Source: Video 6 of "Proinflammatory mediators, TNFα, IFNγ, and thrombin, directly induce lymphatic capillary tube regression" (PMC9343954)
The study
The authors grow human dermal lymphatic endothelial cells in serum-free 3D collagen or fibrin gels with five growth factors and a four-drug mixture, FIST (forskolin, IBMX, SB239063, tubacin), used to obtain tube networks. They then add proinflammatory mediators, with or without further drugs, and follow the cells.

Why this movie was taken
It is one of a set comparing drug mixtures. By the supplementary legend, this is a collagen gel given TNFα and IFNγ (10 ng/mL each) and thrombin (1 μg/mL) together with FISTSB (FIST plus 25 μM SB415286, a GSK3β inhibitor), filmed from 48 to 72 h of culture. The main text cites this number for a fibrin gel instead, so the matrix and drug mixture are not fully certain. Single panel, monochrome transmitted light, no fluorescent marker, 10x objective. Methods give one image every 10 min; playback is 12 frames/s. The file's frame count does not exactly match this. No clock or scale bar is visible in the frames supplied.

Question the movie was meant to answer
What happens to the cells and any network they form during the day after the mediators and drugs are added?

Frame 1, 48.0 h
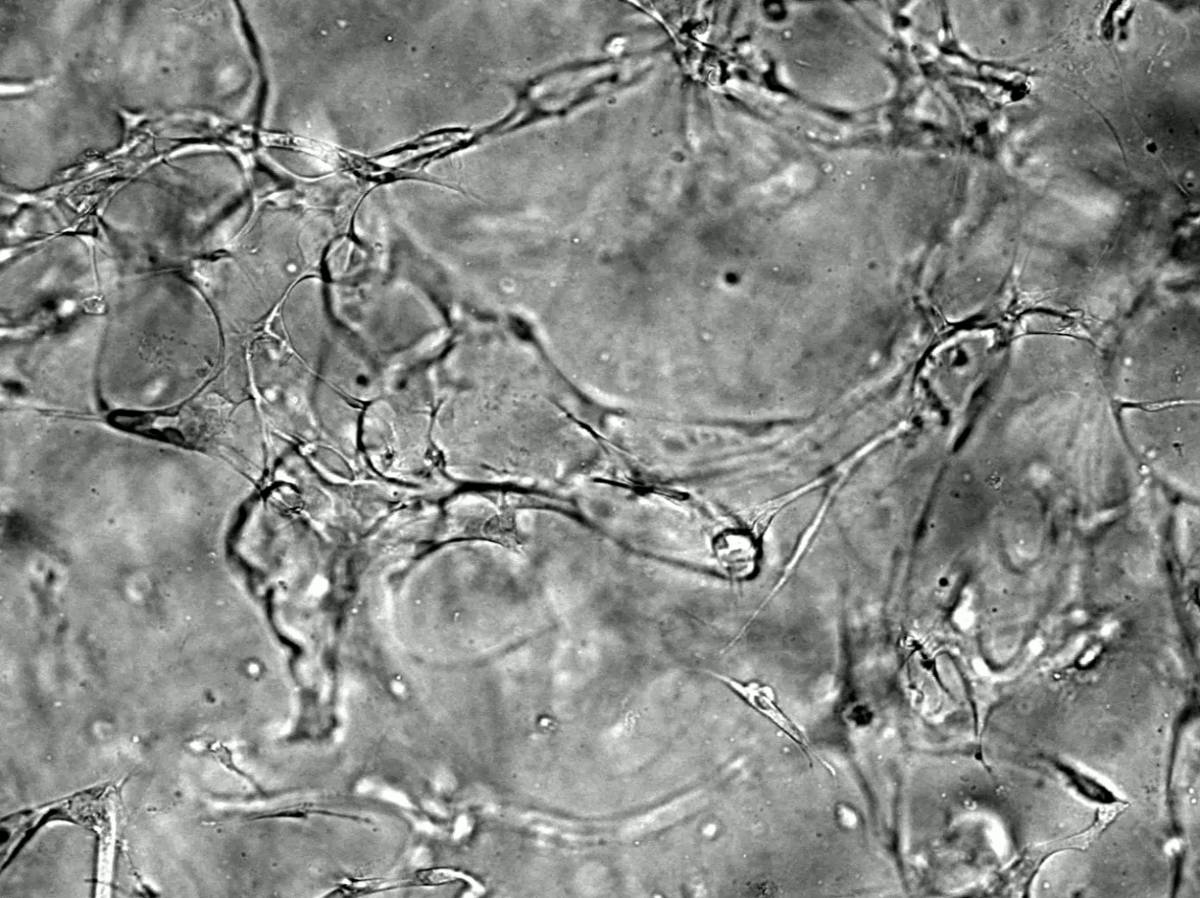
Human dermal lymphatic endothelial cells have assembled into a multicellular network by 48 h: branching cords join at nodes and enclose wide, rounded stretches of cell-free gel, and some cords show paired, roughly parallel borders that may be the walls of tubes, although transmitted light cannot prove a lumen. Many strands blur because the network runs through the gel's depth. Cell–cell adhesion, probably through VE-cadherin junctions, must hold these cords together while integrins grip the matrix and actomyosin keeps them taut; the straight strands and the thin processes at the nodes fit a network under tension. A few spindle-shaped cells lie apart from it, and scattered rounded bodies could be unincorporated or dying cells.

Growth factors supply survival and morphogenetic signals. Of the FIST drugs, forskolin and IBMX raise cAMP, which in endothelium generally strengthens junctions, SB239063 blocks p38, and tubacin blocks HDAC6, preserving acetylated microtubules. TNFα, IFNγ and thrombin push the other way: in other endothelia they loosen junctions, thrombin drives Rho-dependent contraction, and the cytokines can promote death. The test is whether the drugs, possibly including the GSK3β inhibitor, keep the network intact. At this point it is connected and shows no general collapse, so it serves as the baseline.

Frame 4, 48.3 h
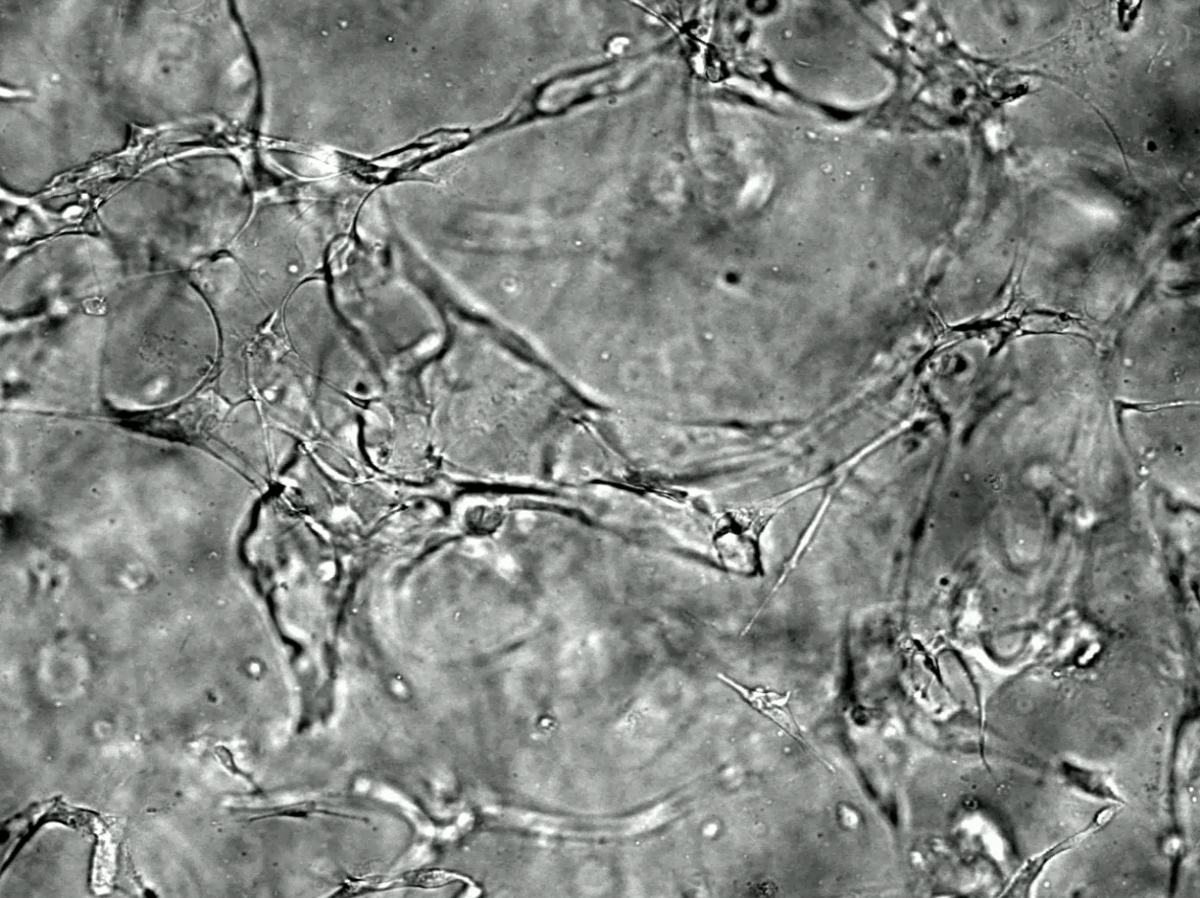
Individual cells are pulling in their edges while the network they belong to stays connected. On the underside of the central cord, a thinly spread, granular cell retracts step by step into a compact, rounded body within about 20 minutes. The cell sheet at the lower left network corner also loses its sharp point and becomes blunt. Along the diagonal cord, a bulging cell flattens early and the strand becomes smoother, although a slight focus shift may contribute.

Retraction this fast fits actomyosin contraction combined with release of matrix adhesions, rather than new gene expression. In other endothelia, thrombin acting through PAR1 and RhoA shortens cells within minutes, so it is a plausible driver here. Ordinary remodelling, entry into mitosis or early death could also round a single cell, and this movie has no untreated comparison. The main cords and nodes persist, so adhesion still outweighs this local pulling, and there is no general collapse.

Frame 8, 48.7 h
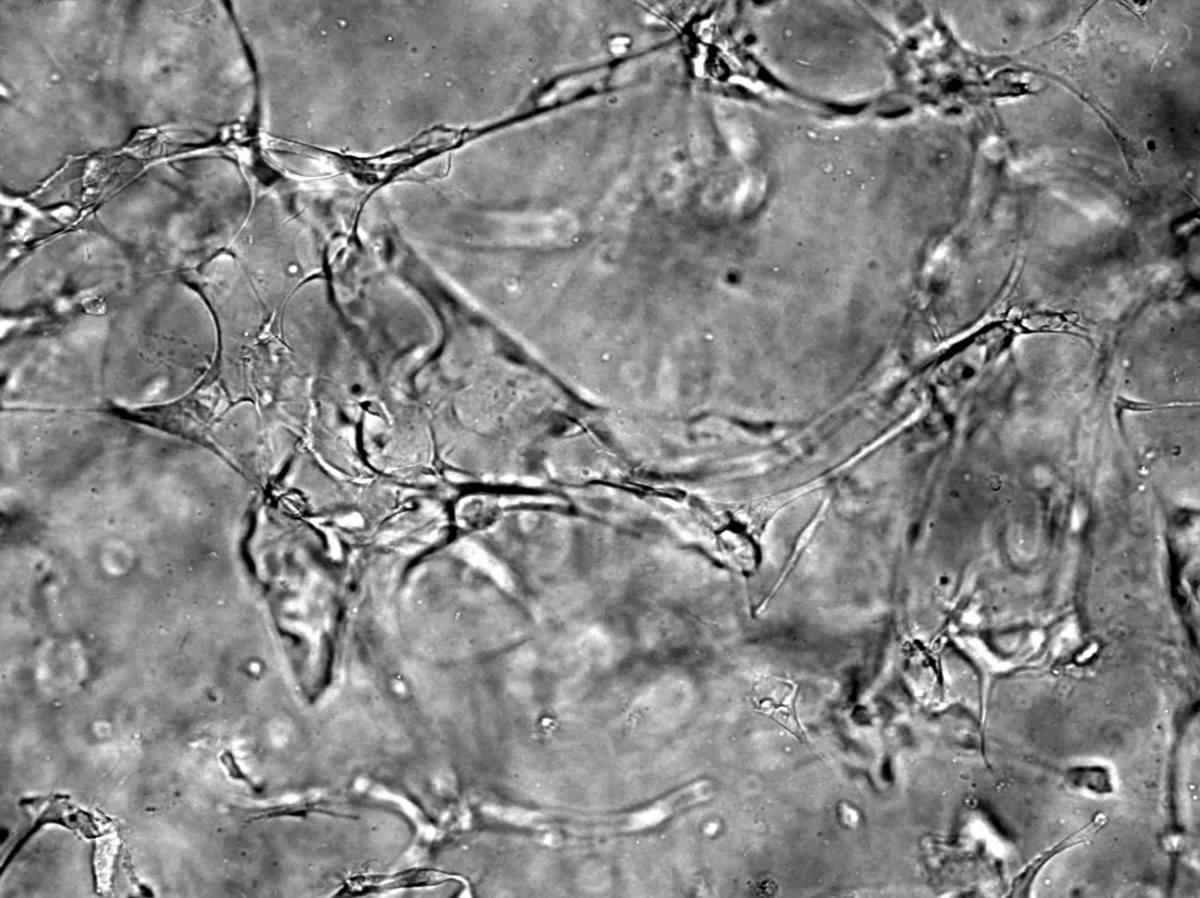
Retraction now affects cells in several parts of the network, while the thicker cords hold. The isolated spindle cell below the central cord draws in its long processes over the first few frames and becomes a small, angular body. Near the lower right, a tapered cell shortens into a compact block and a gap opens between it and the strand it had met, so at least one slender link appears to have been lost. The pointed end of a nearby cell cluster also withdraws, and some fine threads in the left plexus disappear, though a slight focus change could hide some of them.

Similar shortening in separate cells makes mitosis or one dying cell a weaker explanation and favours a shared stimulus. Thrombin-driven RhoA contraction remains plausible, but disturbance from changing the medium could do the same. Thin processes probably yield first because they have few adhesions, whereas the cords share load across many junctions. I see no clear fragmentation of the shortened cells, so this looks like contraction rather than completed death.

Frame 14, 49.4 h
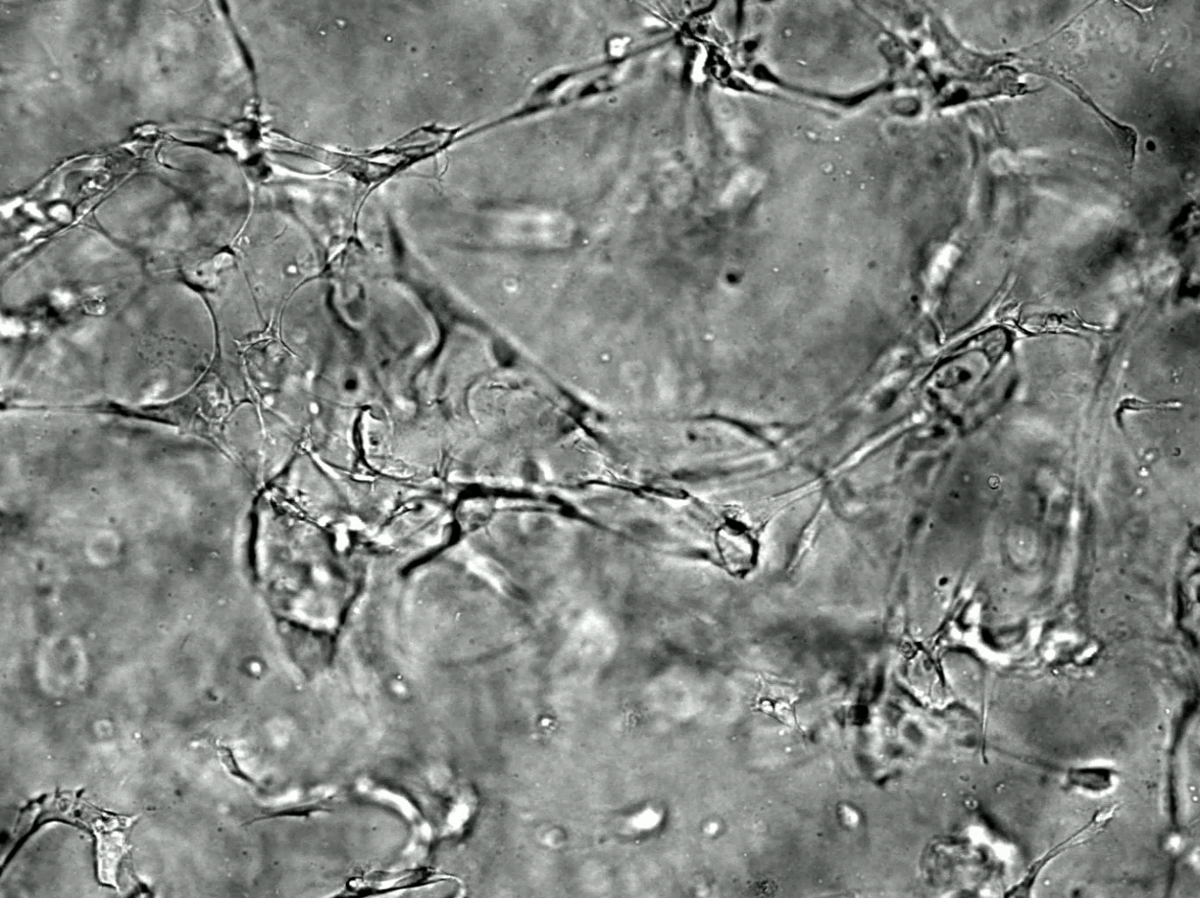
The network is now losing a multicellular strand as well as single-cell processes. The long strand below the central cord thins around 49.0 h and has parted by 49.1 h. One part draws back into its branched node and the other shortens into an isolated, compact body, with empty gel between them. Recoil in opposite directions suggests the strand was under tension and that a cell–cell junction, or a thinly stretched cell, gave way. Thrombin-driven RhoA contraction, with cytokine-weakened VE-cadherin adhesion, could do this, but the cause is not shown.

Matrix attachments also yield: the pointed sheet below the left plexus withdraws its tip in steps, and the slender process at the right end of the central cord loses its anchored point by about 49.1 h. In the right-hand cord, cells part around an oval space, which could be a widening lumen or a gap between cells. The main cords stay connected, so whatever protection the drugs give is partial so far.

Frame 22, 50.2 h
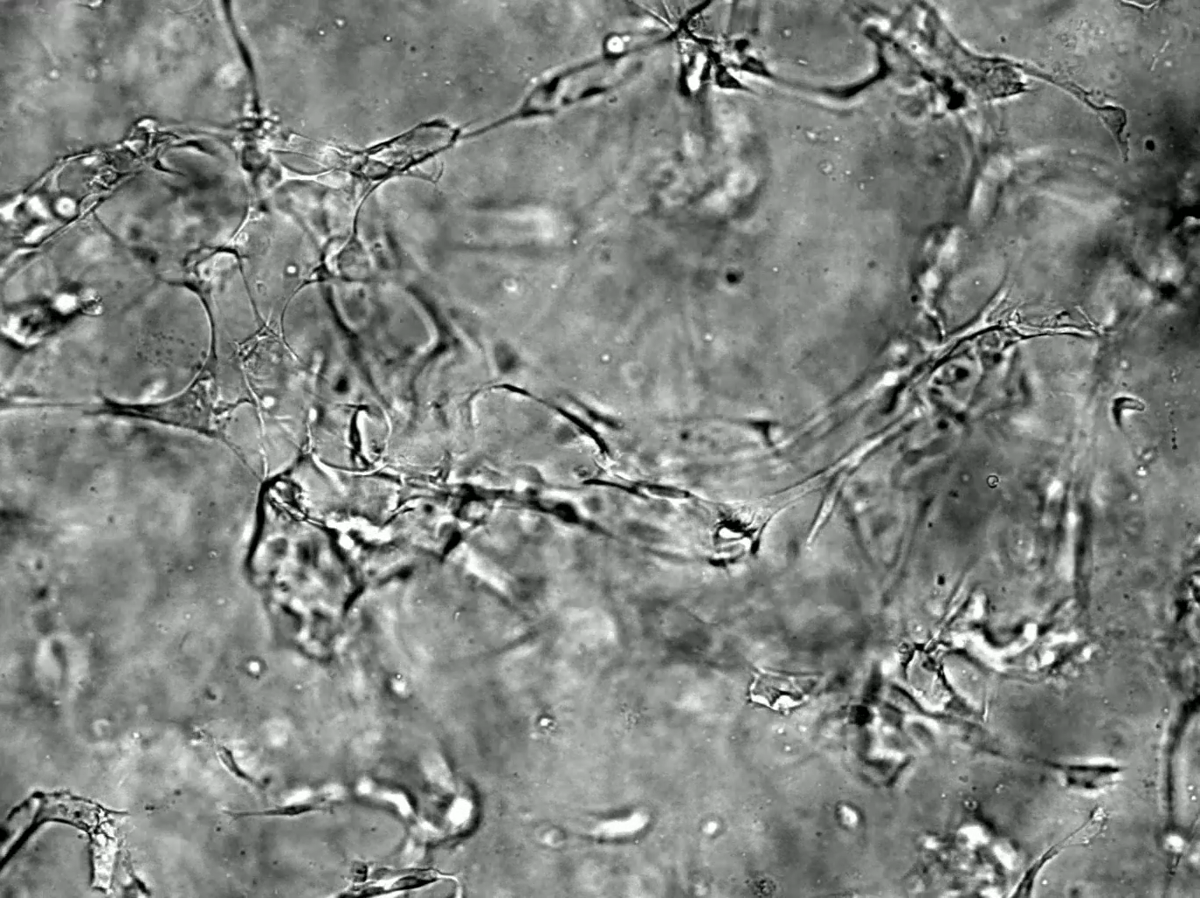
Network tension is now giving way within the cords, and cells are reorganising rather than only shrinking. The straight edge of the diagonal cord fades over several frames, leaving a gap near its lower end by 50.1–50.2 h. An arched strand beside it becomes thicker and more distinct, as if cells lost a taut attachment and gathered along a remaining path, although a focus shift around 49.7 h may contribute. At the right end of the central cord, cells around the ring-like opening draw inward until it is a narrow slit, probably by actomyosin contraction. The lower left sheet keeps losing its tip, and an isolated cell at the right pulls in its last long process.

Some cells now elongate: the compact cell at lower right flattens and regains a pointed end, so its contraction was reversible rather than terminal. The oval in the right-hand cord has become less distinct, weakening my suggestion of a widening lumen. Most main cords remain connected.

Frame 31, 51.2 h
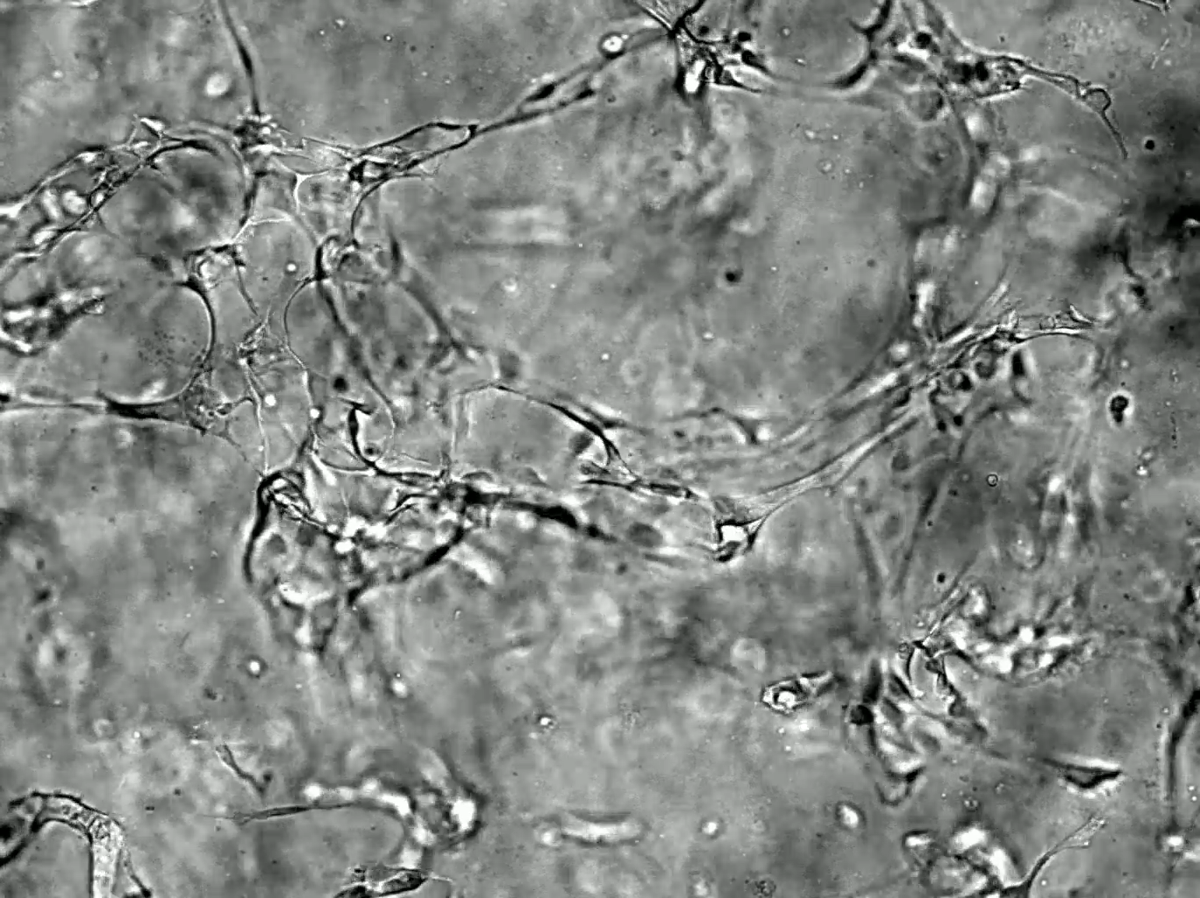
The network has moved from losing links to a balance of retraction and re-extension, with its main cords still joined. Below the right-hand cord, a tapered side process shortens stepwise and is nearly absorbed by 51.2 h. At the adjoining node, the spiky edge becomes smooth and a thin cell sheet joins it to the cord. That junction therefore holds while a free-ended process, presumably anchored only to gel, lets go.

The compact cell at lower right changes from angular to spindle-shaped by 50.8 h, its point directed toward the neighbouring cluster, although a gap remains. The isolated piece of the strand that parted below the central cord, compact at 49.4 h, has likewise stretched out, and its leading end advances toward its old node. Such polarised protrusion, probably Rac-driven, shows that contraction was reversible in both. The arched strand thins at its left end while its cell material shifts toward the central cord, so cells are redistributing along surviving paths.

The isolated hooked cell at right instead balls up by 50.5 h and looks lobed at 51.2 h. Early death is possible, but unlabelled images cannot separate it from extreme contraction.

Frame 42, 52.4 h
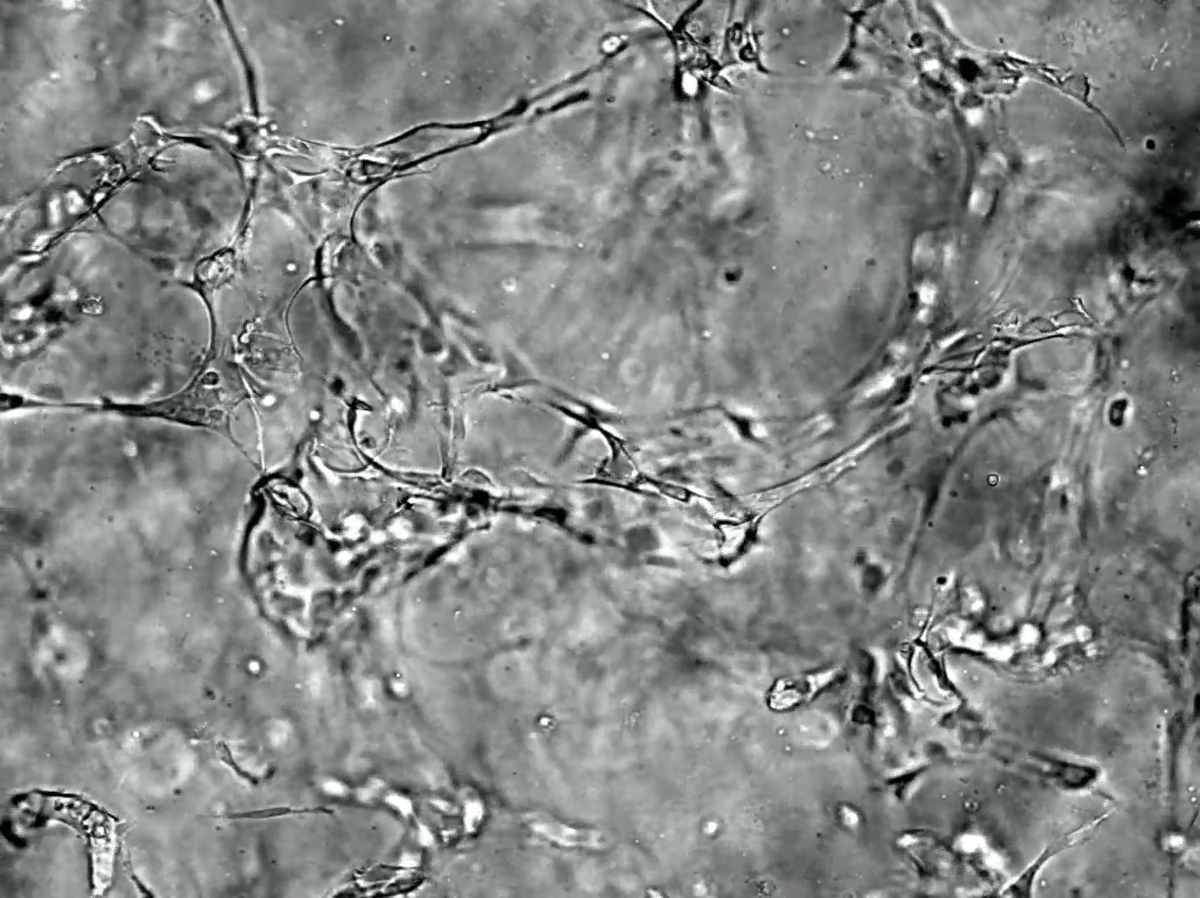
Strain is still being released link by link, while surviving cells contract into compact groups and some rebuild contacts. Along the top, the thin, curved strand between the two upper cell clusters, already weakening when the interval began, fades steadily into the gel background by about 52 h, leaving a separate, upright cell border beside the right cluster. So gradual a loss fits slow thinning and withdrawal of cell extensions better than a sudden snap, although some focus drift may add to it. The lower edge of the central cord also thins and shortens gradually.

Below the left plexus, the ragged sheet draws in its trailing tip and becomes a rounded, smooth-edged sac. Contraction along its margin, with cells still adhering inside, would produce that shape.

Meanwhile, the isolated strand piece below the central cord keeps moving as a unit toward its old node and roughly halves the gap, with a faint thread reaching between them. The recovering cell at lower right elongates and nearly meets a process reaching up from a cell below, though contact is not proven. The arched strand now rests a branched foot on the central cord. Protrusion and adhesion therefore still work, despite the continuing losses.

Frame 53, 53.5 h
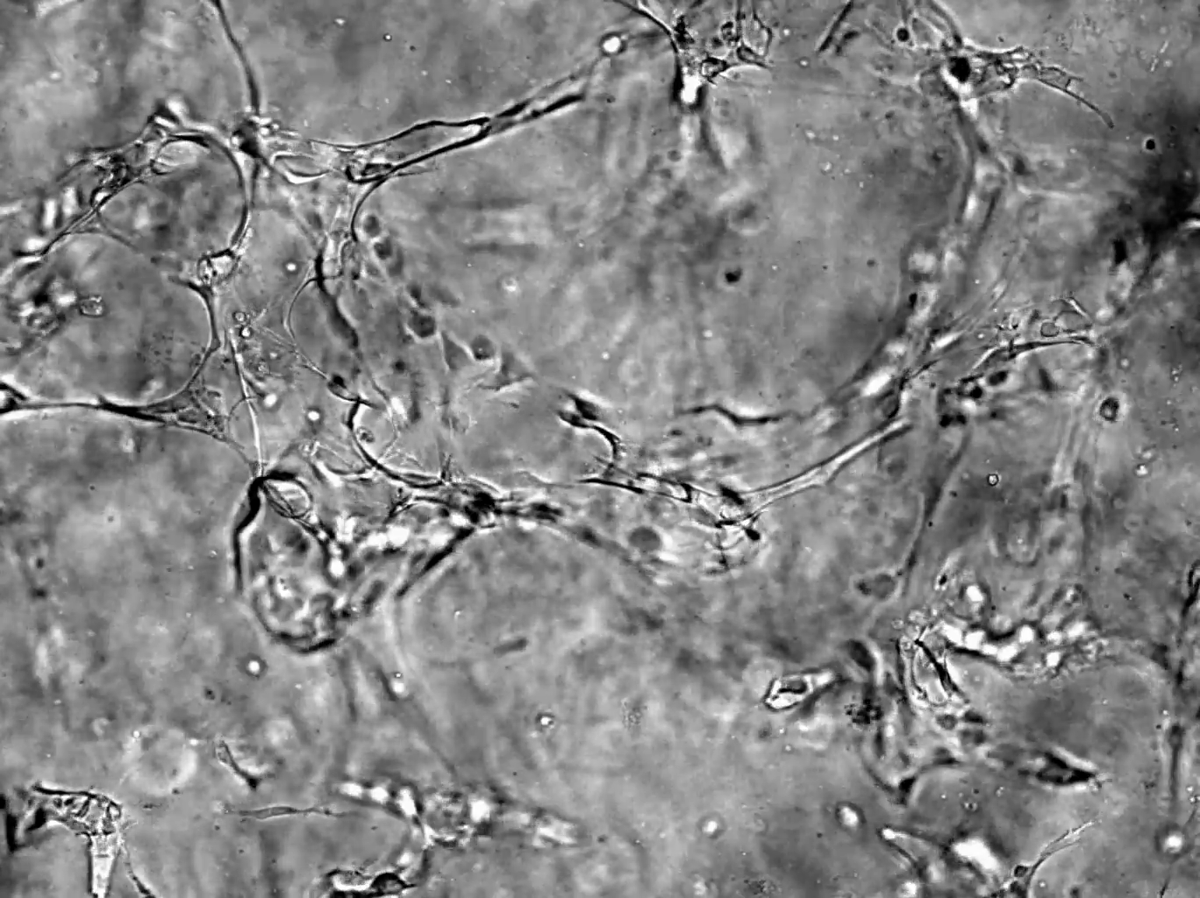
Cells along the cords on the lower left side of the large gel space are losing hold of one another, so this stretch of network is breaking into separate contractile units. The arched strand's thin left arm fades from about 52.8 h and is gone by 53.1 h. Its middle foot withdraws too, and the cell material gathers into a thick hook still attached at its right end. Along the diagonal cord, cells now sit as a broken row of rounded bodies, although focus may exaggerate the gaps. Failing VE-cadherin junctions combined with actomyosin pull would produce this beading, but weakened matrix adhesion could also contribute.

The sac's margin becomes smoother and more sharply defined, fitting continued contraction of a still-cohesive group. At the central cord's right end, the compact ring breaks up into thin, spiky processes, perhaps retraction fibres.

Extension continues nearby, where a short cell above that end lengthens into a spindle. At lower right, the process that nearly met the recovering cell pulls back, so no lasting contact formed.

